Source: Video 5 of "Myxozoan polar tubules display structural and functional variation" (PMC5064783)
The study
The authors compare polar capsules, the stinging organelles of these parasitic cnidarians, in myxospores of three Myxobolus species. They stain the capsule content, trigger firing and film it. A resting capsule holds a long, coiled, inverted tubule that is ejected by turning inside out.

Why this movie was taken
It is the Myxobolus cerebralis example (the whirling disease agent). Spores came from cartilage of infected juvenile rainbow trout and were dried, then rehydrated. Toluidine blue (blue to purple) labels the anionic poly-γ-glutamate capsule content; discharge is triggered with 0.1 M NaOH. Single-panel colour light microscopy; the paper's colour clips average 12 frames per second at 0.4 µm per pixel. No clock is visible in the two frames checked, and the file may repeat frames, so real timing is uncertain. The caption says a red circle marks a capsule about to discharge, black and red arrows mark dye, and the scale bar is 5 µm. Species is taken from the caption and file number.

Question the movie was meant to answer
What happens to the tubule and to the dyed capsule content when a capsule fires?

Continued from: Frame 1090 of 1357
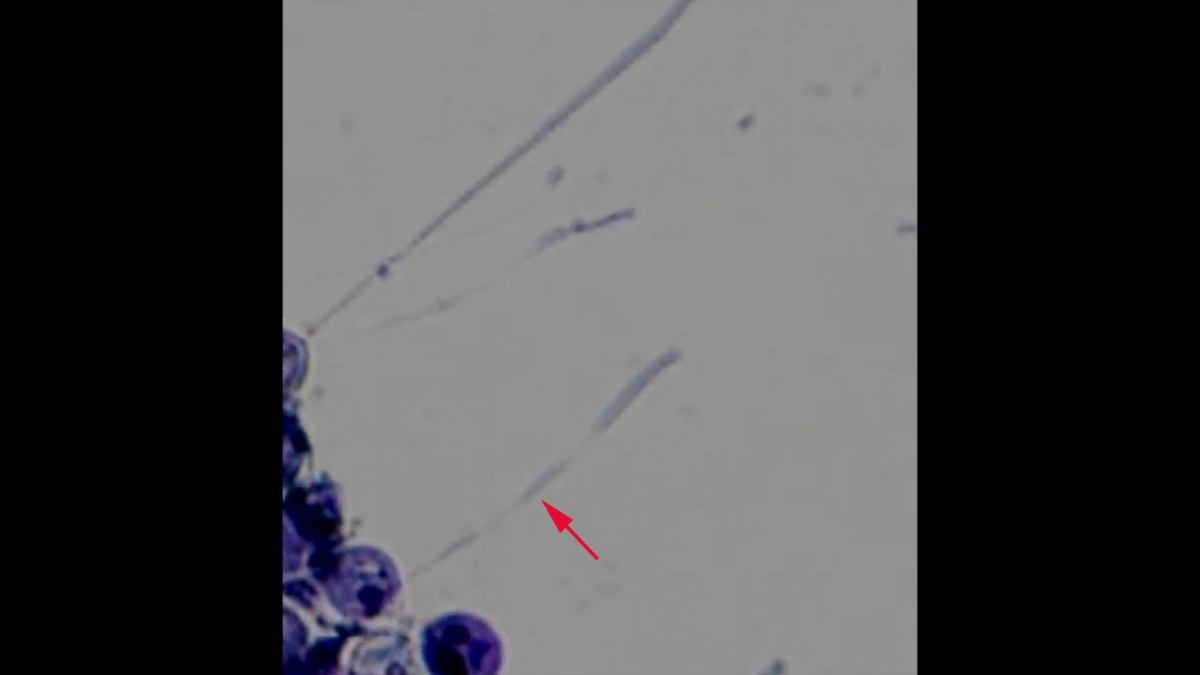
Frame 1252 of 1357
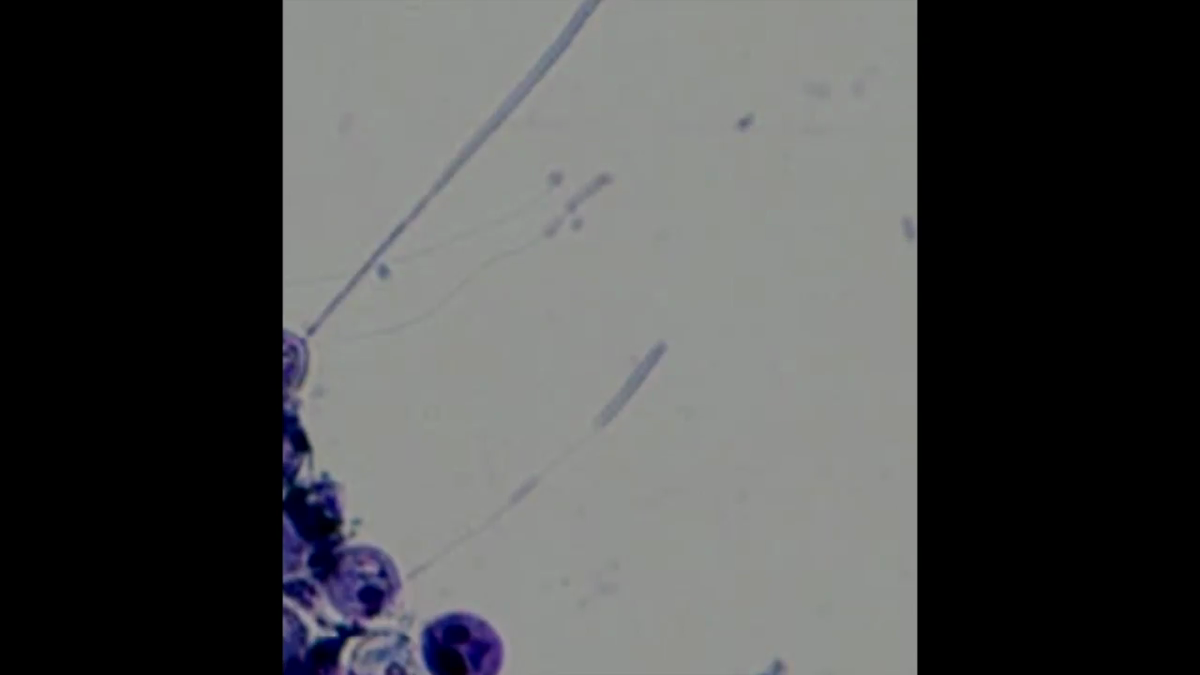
The first fired tubule now moves its content from spore toward tip. The middle stained segment advances and merges with the distal one, whose inner end briefly turns more metachromatic. The proximal segment follows by about one spore diameter, while the base stays put and the tip shifts little. A fine strand remains behind, so the wall is probably narrowing elastically and squeezing fluid and poly-γ-glutamate outward; higher pressure in small bulges could also drain them into the larger one. After the merger the distal segment shortens by more than a quarter at unchanged width, and the tubule's total stain falls, so content is being lost through wall or tip or its dye is unbinding, though no dye cloud appears.

The earlier outer tubule repeats this: its small inner segment moves outward and disappears, leaving a thin, wavy shaft. Its tip also swings free of the particle on the glass that it had been lying across.

The newest tubule swings quickly, then slowly, consistent with damped recoil. Its base is now stained down to the spore, so I withdraw my suggestion that segmentation was starting there. Its spore, which had looked empty after firing twice, regains a dark stained body inside. A fired spore can thus restain, so the dense body in the first fired spore need not be a loaded second capsule.

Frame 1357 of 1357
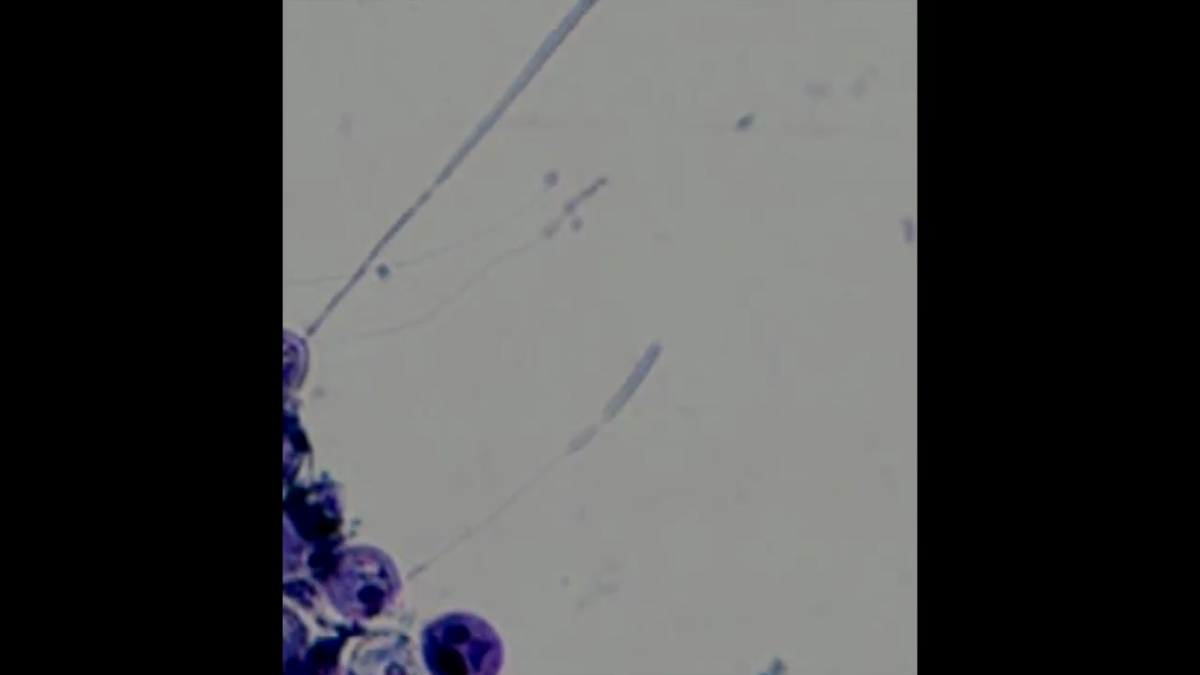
The first fired tubule is still moving its content outward: its small stained segment creeps about one spore diameter toward the tip at a nearly steady pace and almost reaches the distal segment, while the base stays put. The shaft behind it remains a fine strand, as expected if the wall narrows and squeezes fluid along. The distal segment shortens by roughly a seventh, at unchanged width and without taking up this segment, and the tubule's total stain falls by about a fifth, so content is probably leaving or losing its dye. No cloud appears. In the study's films of the two other *Myxobolus* species, stained material does leave visibly along the shaft, so loss here must be much slower or more dilute. In *Ceratonova shasta*, another myxozoan, dye enters the tubule without escaping (PMC5566210).

The newest tubule now narrows at a point well beyond its spore, and a second narrowing develops nearer the base. Segmentation is therefore probably starting after all, farther out than I first proposed. The earlier outer tubule's end also thins, consistent with further emptying. Firing thus appears to have two phases: near-instant eversion, then slow outward transport. The twice-fired spore's new stained body keeps darkening, so the first spore's dense body remains ambiguous: a second capsule or restained residue.

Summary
Each *Myxobolus cerebralis* spore carries two polar capsules, each holding a coiled, inverted tubule. In related nematocysts, water drawn in by poly-γ-glutamate and its counterions builds the pressure for eversion. After NaOH, one capsule fired near frame 109: its tubule emerged within about six movie frames while the stain in its spore fell by about 30%, then more slowly to half by about frame 350. Through frame 700 the tubule straightened, swung and shortened by about a third, probably by elastic recoil, staying attached and stained. Meanwhile the body in its spore darkened again. Frames 703–820 were mainly caption and fades, covering a stated 80-second gap, during which a capsule of a clump-edge spore probably fired.

In the sequence shown at four times speed, pale breaks were present from the start and crept outward. By 988 stained content had split into segments, which advanced toward the tip, some merging, through 1357. A fine strand remained behind, so the wall probably narrowed around the departing content. An outer tubule thinned similarly. Near frame 1012 the clump-edge spore fired its second capsule. The recording probably skips time between 979 and 982, so real durations are uncertain.

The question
The movie answers this largely. A firing capsule sends out a long tubule almost at once; the tubule then straightens and shortens (frames 109–700). Eversion is barely resolved: one later firing is probably caught partway (1012). Stained content probably enters the tubule, because stain in the spore falls as the tubule emerges and the tubule's stain then rises slightly; a stained wall complicates this. Later transport is clear: stained segments move toward the tip along an attached shaft (frames 826–1357), leaving a fine strand. Release is not seen directly. From 1135 to 1357 the tubule's total stain falls by about 40% at steady focus, so content or its dye is being lost, but no cloud appears, unlike the study's films of the other two species, where stained material leaves visibly along the shaft.

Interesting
1. The tubule keeps shortening after firing, from about 650 to 350 pixels overall (nearly half), steadily and through large changes of direction, so tilt alone is unlikely. In myxozoans, contraction is thought to bring spore and host closer (PMC5566210). I am confident of shortening, less of its cause. Three-dimensional imaging with a labelled wall, in alkali and in neutral medium, would test this.

2. Content breaks into segments that move outward and shrink at constant width. Graded wall stiffness or pressure differences between bulges could drive this, with slow leakage through the wall; the movement is clear, its mechanism a guess. Fluorescent content, tracked alongside wall diameter and after cutting the base or tip, would separate capsule pressure from local squeezing.

3. Capsules in one spore can fire independently: the clump-edge spore held two stained bodies before the gap, one after it, and lost the second when another tubule appeared. This could give the parasite two attachment attempts. Confidence is fairly high, though the field edge crops that spore. Both this spore and the first one later darkened again inside, so a stained body after firing does not prove a loaded capsule. Filming isolated spores with both capsules visible, and washing out free dye before firing, would test both points.

